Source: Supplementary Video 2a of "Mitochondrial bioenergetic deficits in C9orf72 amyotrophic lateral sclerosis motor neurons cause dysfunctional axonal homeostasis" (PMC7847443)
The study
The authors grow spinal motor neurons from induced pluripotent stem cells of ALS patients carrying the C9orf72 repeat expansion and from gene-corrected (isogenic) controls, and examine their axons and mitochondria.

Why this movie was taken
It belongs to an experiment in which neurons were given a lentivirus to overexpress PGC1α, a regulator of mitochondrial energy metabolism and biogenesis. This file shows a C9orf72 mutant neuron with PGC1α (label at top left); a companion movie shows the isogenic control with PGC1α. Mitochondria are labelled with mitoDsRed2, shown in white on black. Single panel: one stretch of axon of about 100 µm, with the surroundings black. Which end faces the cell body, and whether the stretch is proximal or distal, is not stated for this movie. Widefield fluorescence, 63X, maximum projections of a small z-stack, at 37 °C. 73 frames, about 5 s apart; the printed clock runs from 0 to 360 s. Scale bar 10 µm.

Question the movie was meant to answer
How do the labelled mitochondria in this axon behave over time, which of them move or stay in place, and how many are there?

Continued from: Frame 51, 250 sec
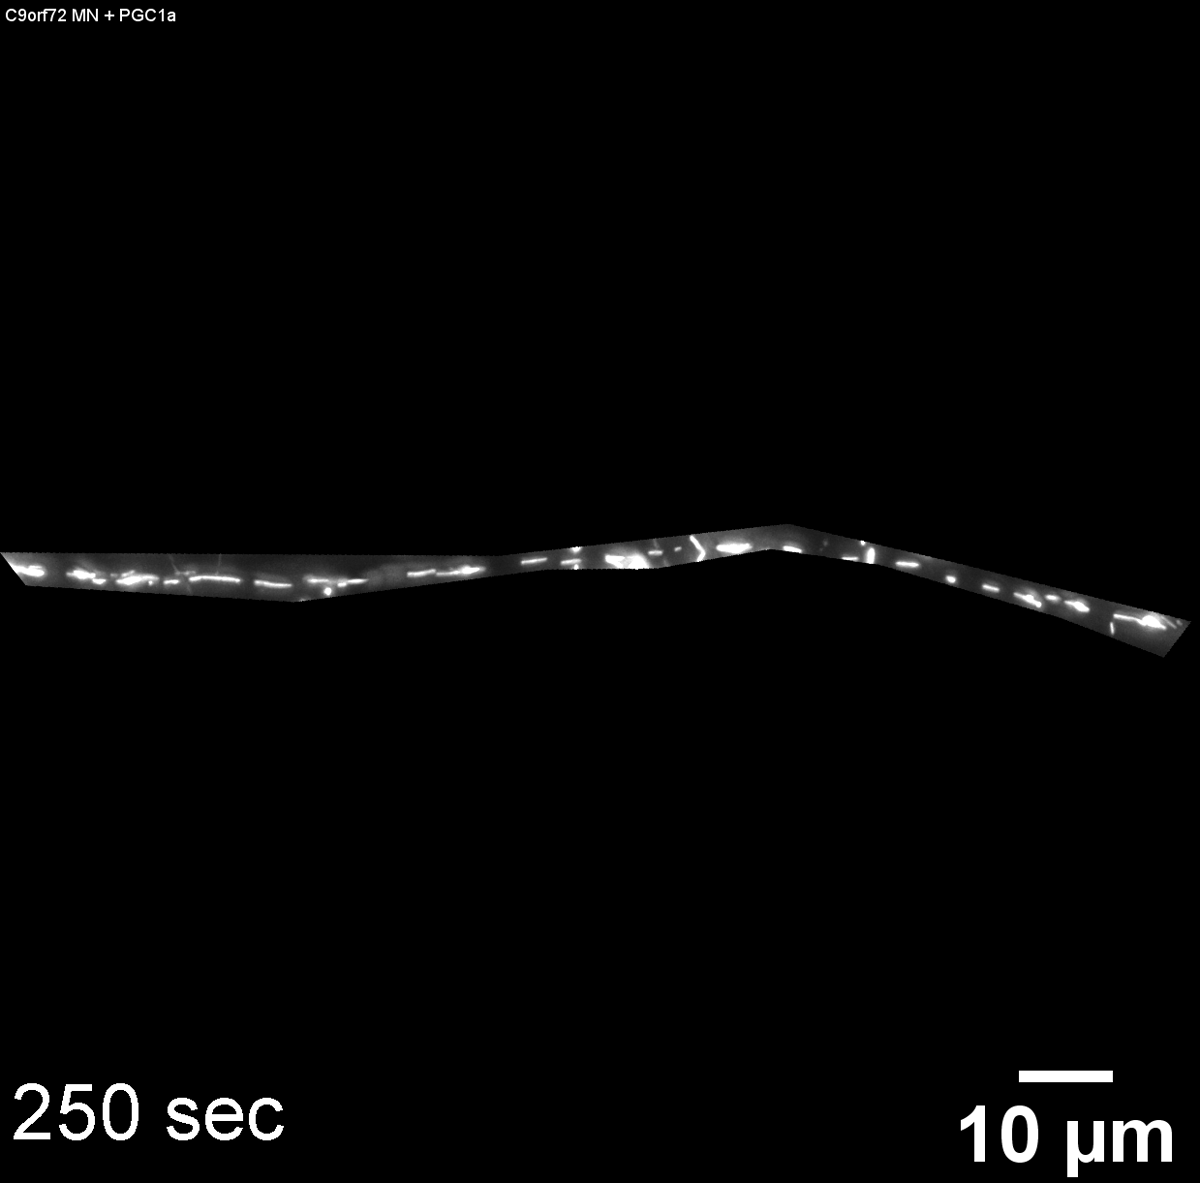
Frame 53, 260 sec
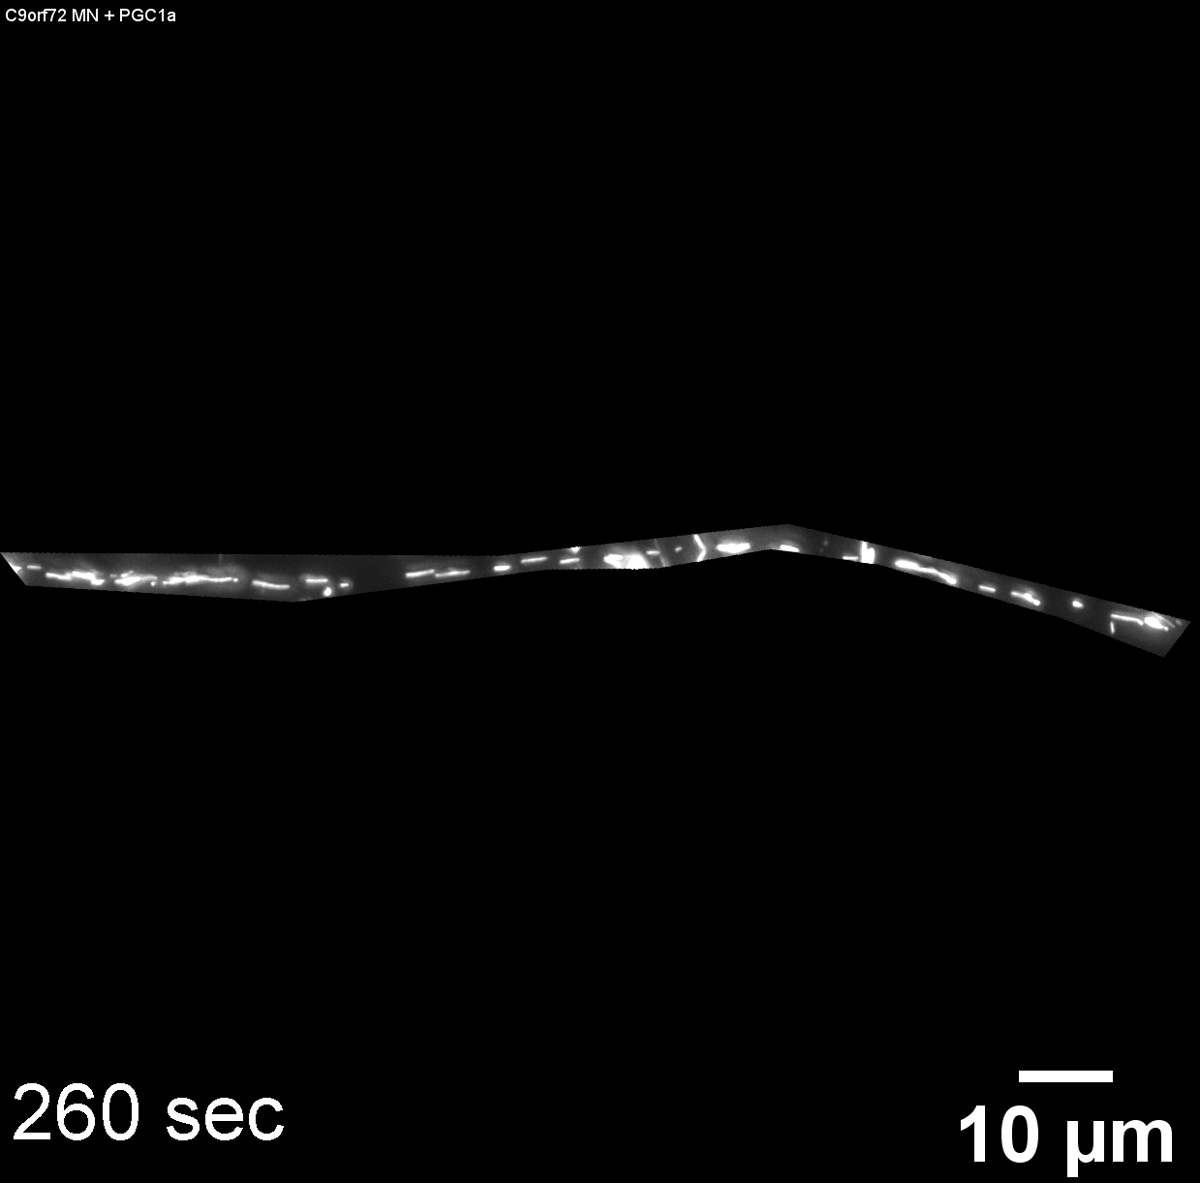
Motors carry a mitochondrion toward the bend in two successive steps of about 1.4 µm/s, past residents that hold their positions. Farther out, the small piece and part of its neighbour leave by 255 s, while the next rods fill out nearer the bend. By 260 s those rods look much as before, and the following one gains a tail, so a single sustained run explains this better than fusion, although relay-like movement of neighbours is possible.

Traffic runs outward on the bend's other side. The extension that entered the long gap is gone by 255 s, leaving the small border mitochondrion in place; the next resident doubles, then is single again at 260 s as the long rod beyond thickens. One traveller at roughly 1.6–1.9 µm/s fits, fast but within the range of microtubule motors. Coming the other way, part of the end rod slides about 2 µm inward and joins the adjacent group.

At the far rod pair, a thick mitochondrion separates toward the central accumulation at about 0.5 µm/s, then slows. If it is the one that arrived from that side, it has reversed. Both accumulation cores largely stay put.

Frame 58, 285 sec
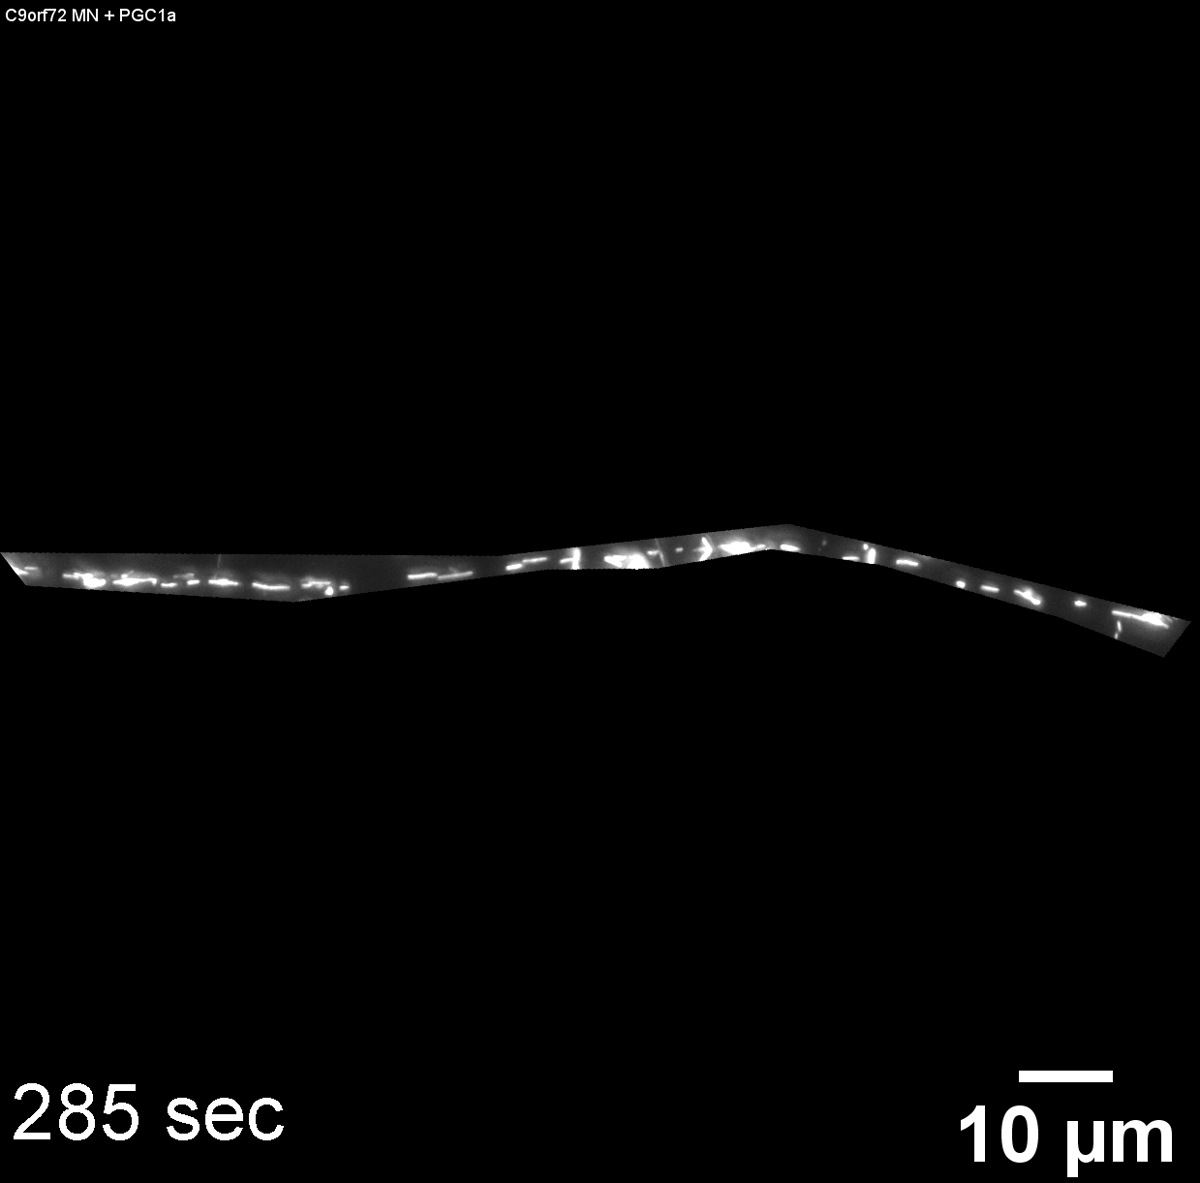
Motors clear a traveller out of the long strand beyond the bend within 5 s, extending the run toward the bend seen at 260 s. From 265 s the strand is only a rod and a small mitochondrion with an empty stretch between them, and both then stay put. The strand was therefore probably two residents bridged by a traveller rather than one fused organelle, though fission is possible. Faint material lies beside the oblique mass at 265 s and the rod at the bend lengthens at 275 s, so the traveller probably passed this way at up to about 1.5 µm/s, then slower; its identity is unproven.

Before the central accumulation, the returning thick mitochondrion creeps another 1–1.5 µm toward the staggered rods and stops beside one, supporting its reversal and that site's role as a stopping place.

Toward the outer accumulation, a long strand opens into short pieces by 265 s, again more like departure or sliding than fission. At the far end beyond the bend, the rod joins the end group. The accumulation cores stay parked.

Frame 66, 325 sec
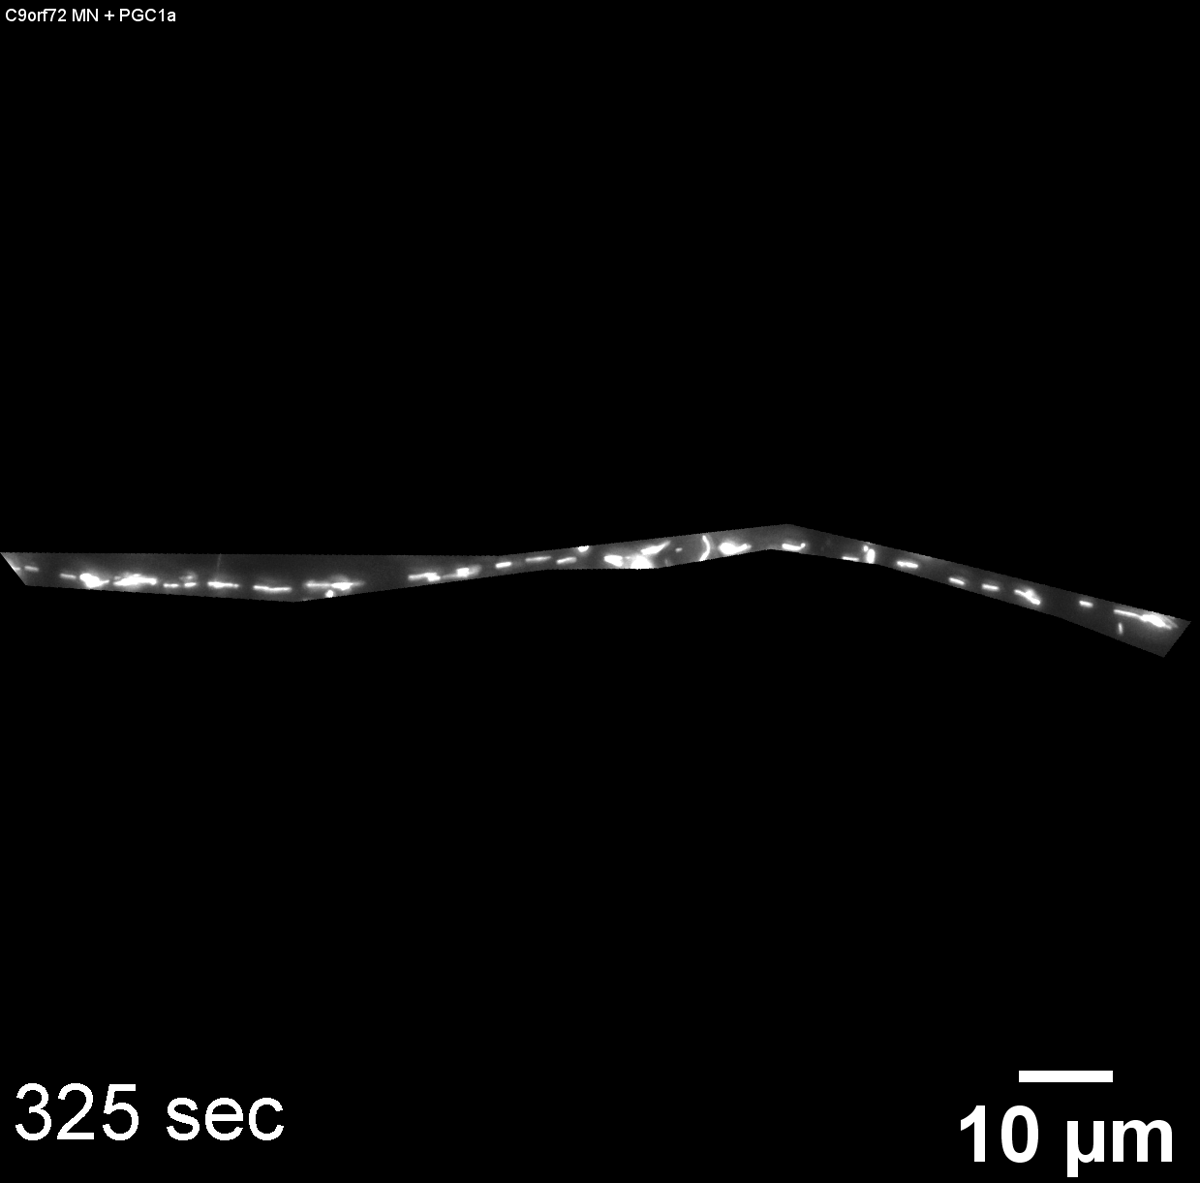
Motors again carry mitochondria both ways through the stretch between the outer and central accumulations. Two small pieces stand in the long gap at 290 s and are gone by 295 s, when the far pair is thicker where its rods meet, so one small mitochondrion probably crossed toward the bend; a fast one can be recorded twice in one projected stack.

A larger one starts from the outer end. At 295 s a strand extends from the end rod, and residents then thicken in sequence: the outer accumulation at 300–305 s, the next rods at 310 and 315 s, the rod bordering the gap at 320 s. By 325 s that rod extends through its small neighbour about 2 µm into the gap. One traveller at roughly 1.1 µm/s passing every resident explains this.

Outward, a thick piece lies beside the staggered rods at 320 s. By 325 s a shorter resident remains, while the inner rod of the far pair is fuller, as if a mitochondrion covered 2–3 µm (about 0.5 µm/s) to reach it.

A strand lies along the central accumulation's bend-facing end at 290 s and again at 325 s, while the core stays compact, so mitochondria probably pass beside it. Beyond the bend most residents shift less than 1 µm, but a small, faint one appears beside the bend rod at 320 s and reaches its neighbour by 325 s.

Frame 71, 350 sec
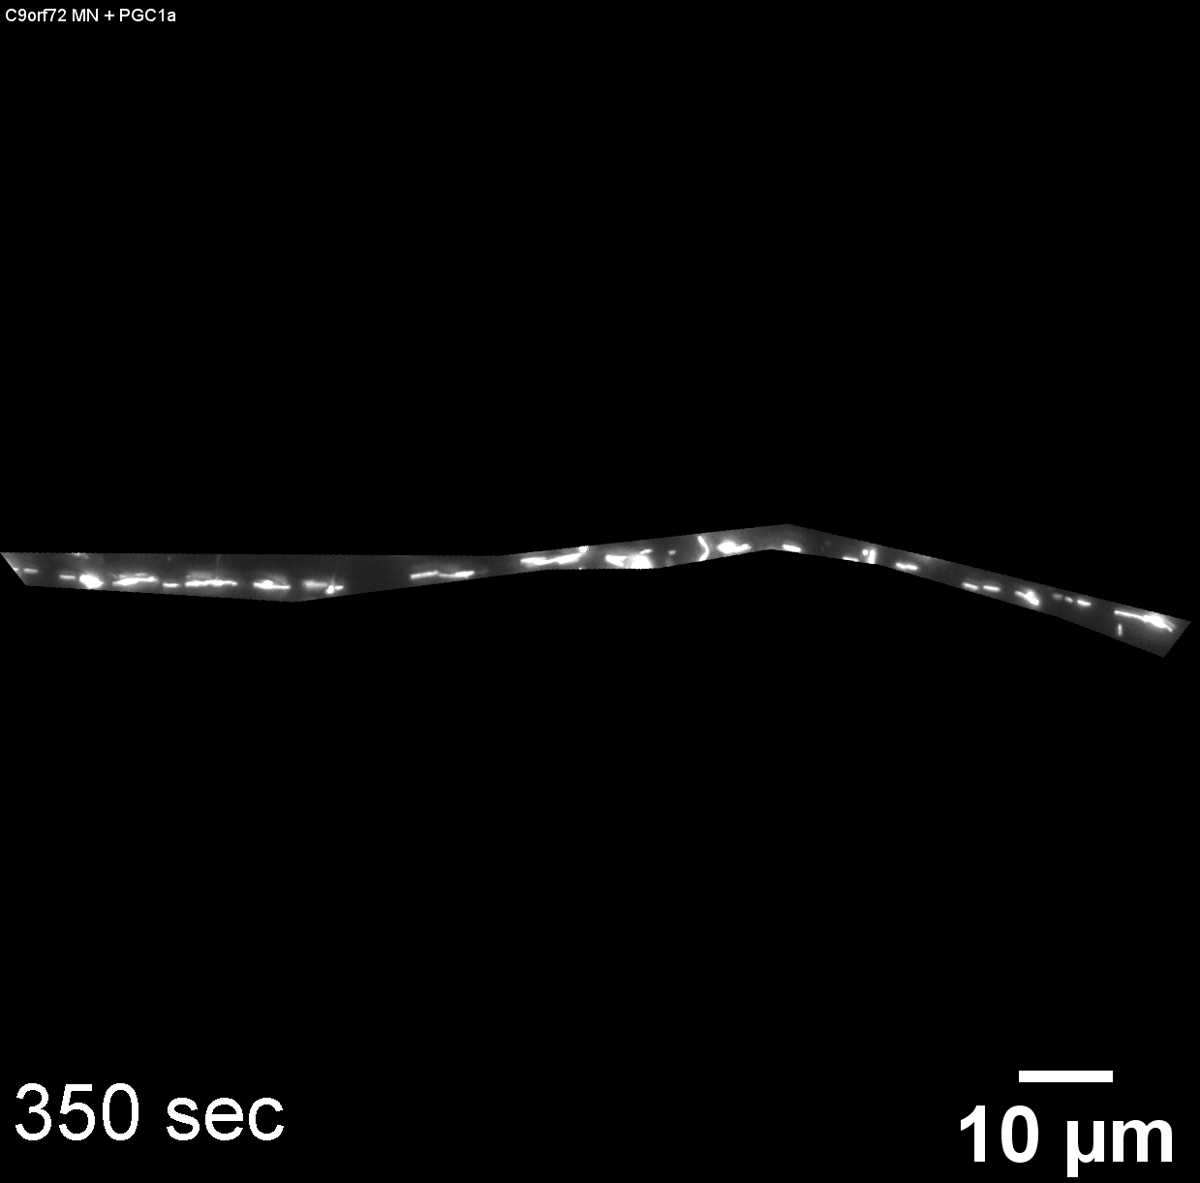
Motors carry mitochondria both ways across the long gap, and opposing travellers pass each other and the residents there. At 330 s the traveller that had entered the gap bridges it to the far pair's outer rod (roughly 0.9 µm/s), while the inner rod loses the fullness it had at 325 s. By 335 s the gap is clear and the pair is short and thick, yet a resident farther out has lengthened, as if the pair's visitor went on outward. By 340 s one piece lies in the gap, heading outward, and the staggered rods have a fuller outer end, each implying about 1.3 µm/s, while both residents of the pair remain. Travellers overlapping and then parting explain this better than fusion and fission, although one may have reversed.

The outward piece probably reaches the gap's border rod by 345 s, and the next rod looks doubled by 350 s. The staggered rods meanwhile join into a strand about 7 µm long, probably by overlap with the inward traveller.

Beyond the bend, a small, faint mitochondrion runs outward without stopping. It leaves the bend at 330 s, emerges past the oblique mass at 335 s, lies beyond the next rod at 340 s, between the following groups at 345 s and beside the stationary small mitochondrion at 350 s: about 26 µm in 20 s, 1.3 µm/s, past every resident. It often shows as two dots, probably one moving organelle caught twice in a stack. The far-end group and the outer accumulation's brightest cluster stay parked.

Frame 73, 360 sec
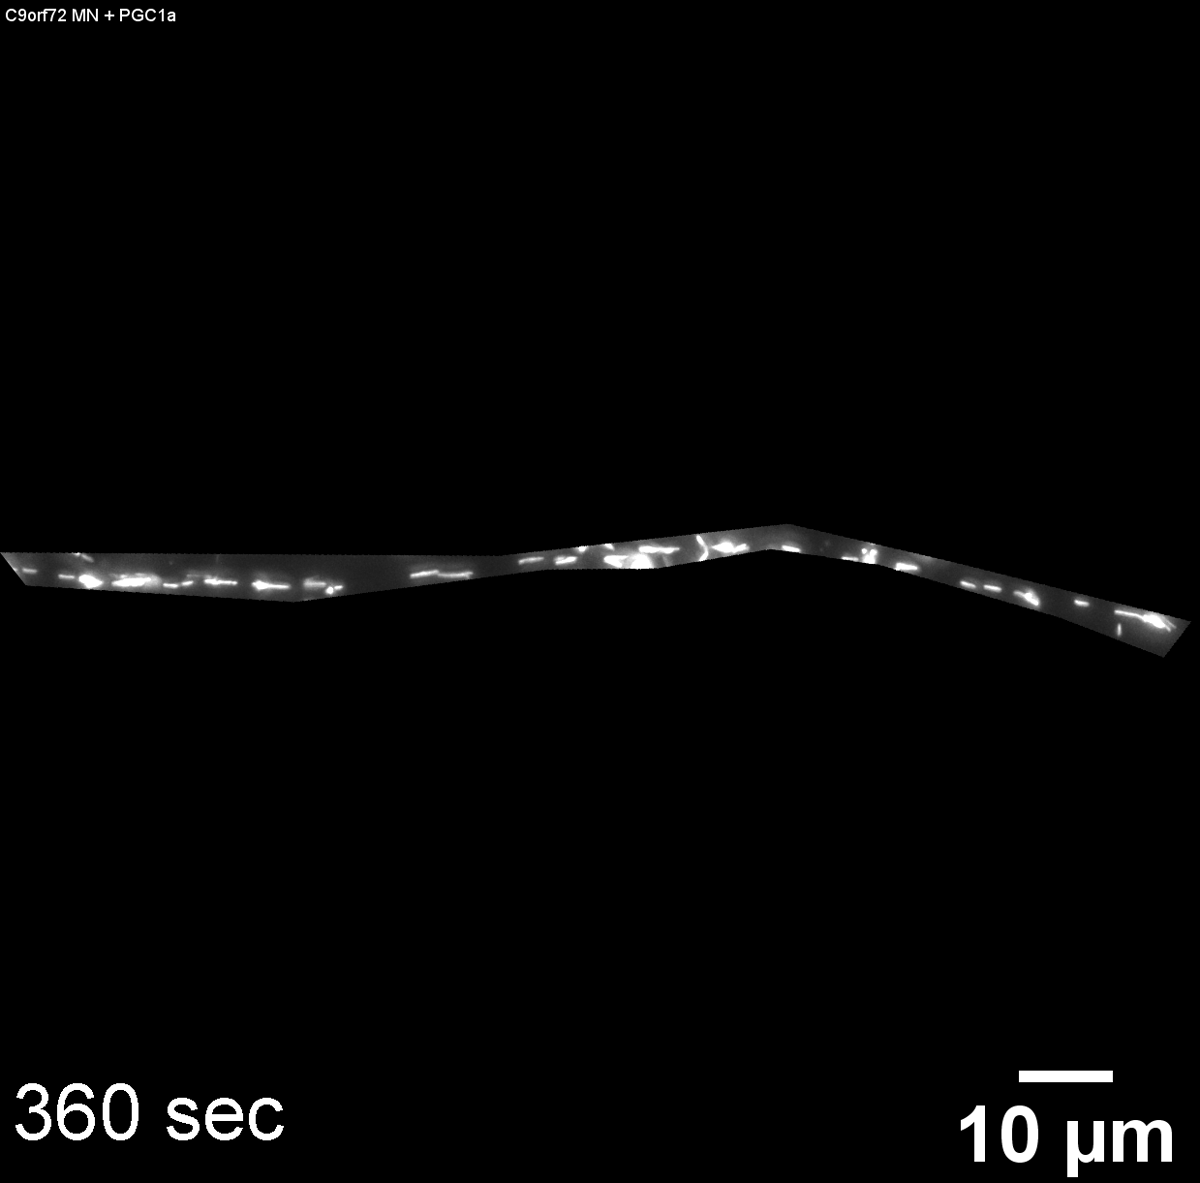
Motors carry a mitochondrion toward the bend and past the central accumulation. The strand of staggered rods at 350 s separates by 355 s into two shorter residents, while a long piece appears alongside the accumulation's outer side and lies near its bend-facing end by 360 s. One traveller running at about 1 µm/s explains this better than fission in place, although material already at the accumulation may contribute. It is probably the organelle that set out from the outer end at 295 s, some 65 µm away. Even this crowded site therefore does not block passage.

Toward the outer accumulation, another mitochondrion probably heads the opposite way: the doubled strand shortens, its small outer neighbour thickens at 355 s and thins again by 360 s as the next group fills out (roughly 0.4–0.8 µm/s). Beyond the bend, the fast faint mitochondrion has left the stationary small one by 355 s and probably reached the far-end group, while most residents stay parked.

Over six minutes, a minority of mitochondria travelled both ways among mostly stationary residents, with no obvious net gain or loss of separable objects. A PGC1α effect cannot be judged from this axon alone.

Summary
The axon keeps a largely stationary population of mitochondria, presumably supplying ATP and buffering calcium locally, while motors move a minority between and past them. At 0 s, mitoDsRed2 marks roughly 25 separable objects, including two dense accumulations. By 10–20 s, some mitochondria move and others hold position, with travel in both directions. From 35 to 65 s, mitochondria join and part from residents, which fits sliding past better than lasting fusion; one runs outward from the bend to the far end at about 1.4 µm/s. Between 70 and 90 s, at least two probably cross the long gap. Apparent runs mostly average 0.4–1.5 µm/s, a range expected of kinesin and dynein, and a few may approach 2 µm/s, though 5 s sampling leaves many identities inferred. At 235–250 s, two leave one stopping site together; the leader reaches the next pair while the other stalls. The outer accumulation opens by 230 s and stays divided, and the bend rod shortens from about 6 to 4 µm, so both probably held several mitochondria; the central core stays compact while travellers pass beside it. From 295 to 360 s, one traveller probably crosses some 65 µm toward the bend at about 1 µm/s, and from 330 to 350 s a small one covers 26 µm outward from the bend at 1.3 µm/s.

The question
The movie answers this partly. It clearly shows most mitochondria staying within about 1–2 µm while a minority travel both ways, some pausing often and some running steadily past every resident. The far-end group and the shortened bend rod are still present at 360 s; movement is best shown at 35–55, 70–90, 235–260 and 295–360 s. About 25 objects are separable throughout, with no obvious net change, but accumulations hide members, crossing neurites may add some, and a fast organelle can appear twice in one projected stack, so the true number is unknown. Dense residents hide travellers, so a moving fraction needs careful tracking. Without polarity, directions cannot be called anterograde or retrograde, and one axon without replicate untreated axons cannot show a PGC1α effect.

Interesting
First, mitochondria repeatedly join and separate (35–40, 55–65, 330–340 s). This could mean traffic passes residents on parallel microtubules with little lasting fusion; the steady outward run at 330–350 s supports passage. I am fairly confident about separation, less about absence of fusion, because brief content exchange would be invisible. Photoactivating matrix GFP in one traveller would test for exchange.

Second, the staggered rods before the central accumulation repeatedly receive and release travellers (150, 240, 285, 355 s), whereas the long gap keeps no lasting resident. Local anchoring, calcium or microtubule organisation could differ. Confidence is moderate for the pattern and low for the cause. Longer recordings with syntaphilin knockdown, calcium imaging and a microtubule label would help.

Third, the outer accumulation loosens into clusters by 230 s and remains divided at 360 s. It could be a swelling, a branch point or overlapping neurites releasing members. I am fairly sure it rearranges and unsure why. A membrane fill with super-resolution imaging or correlative electron microscopy could distinguish these.

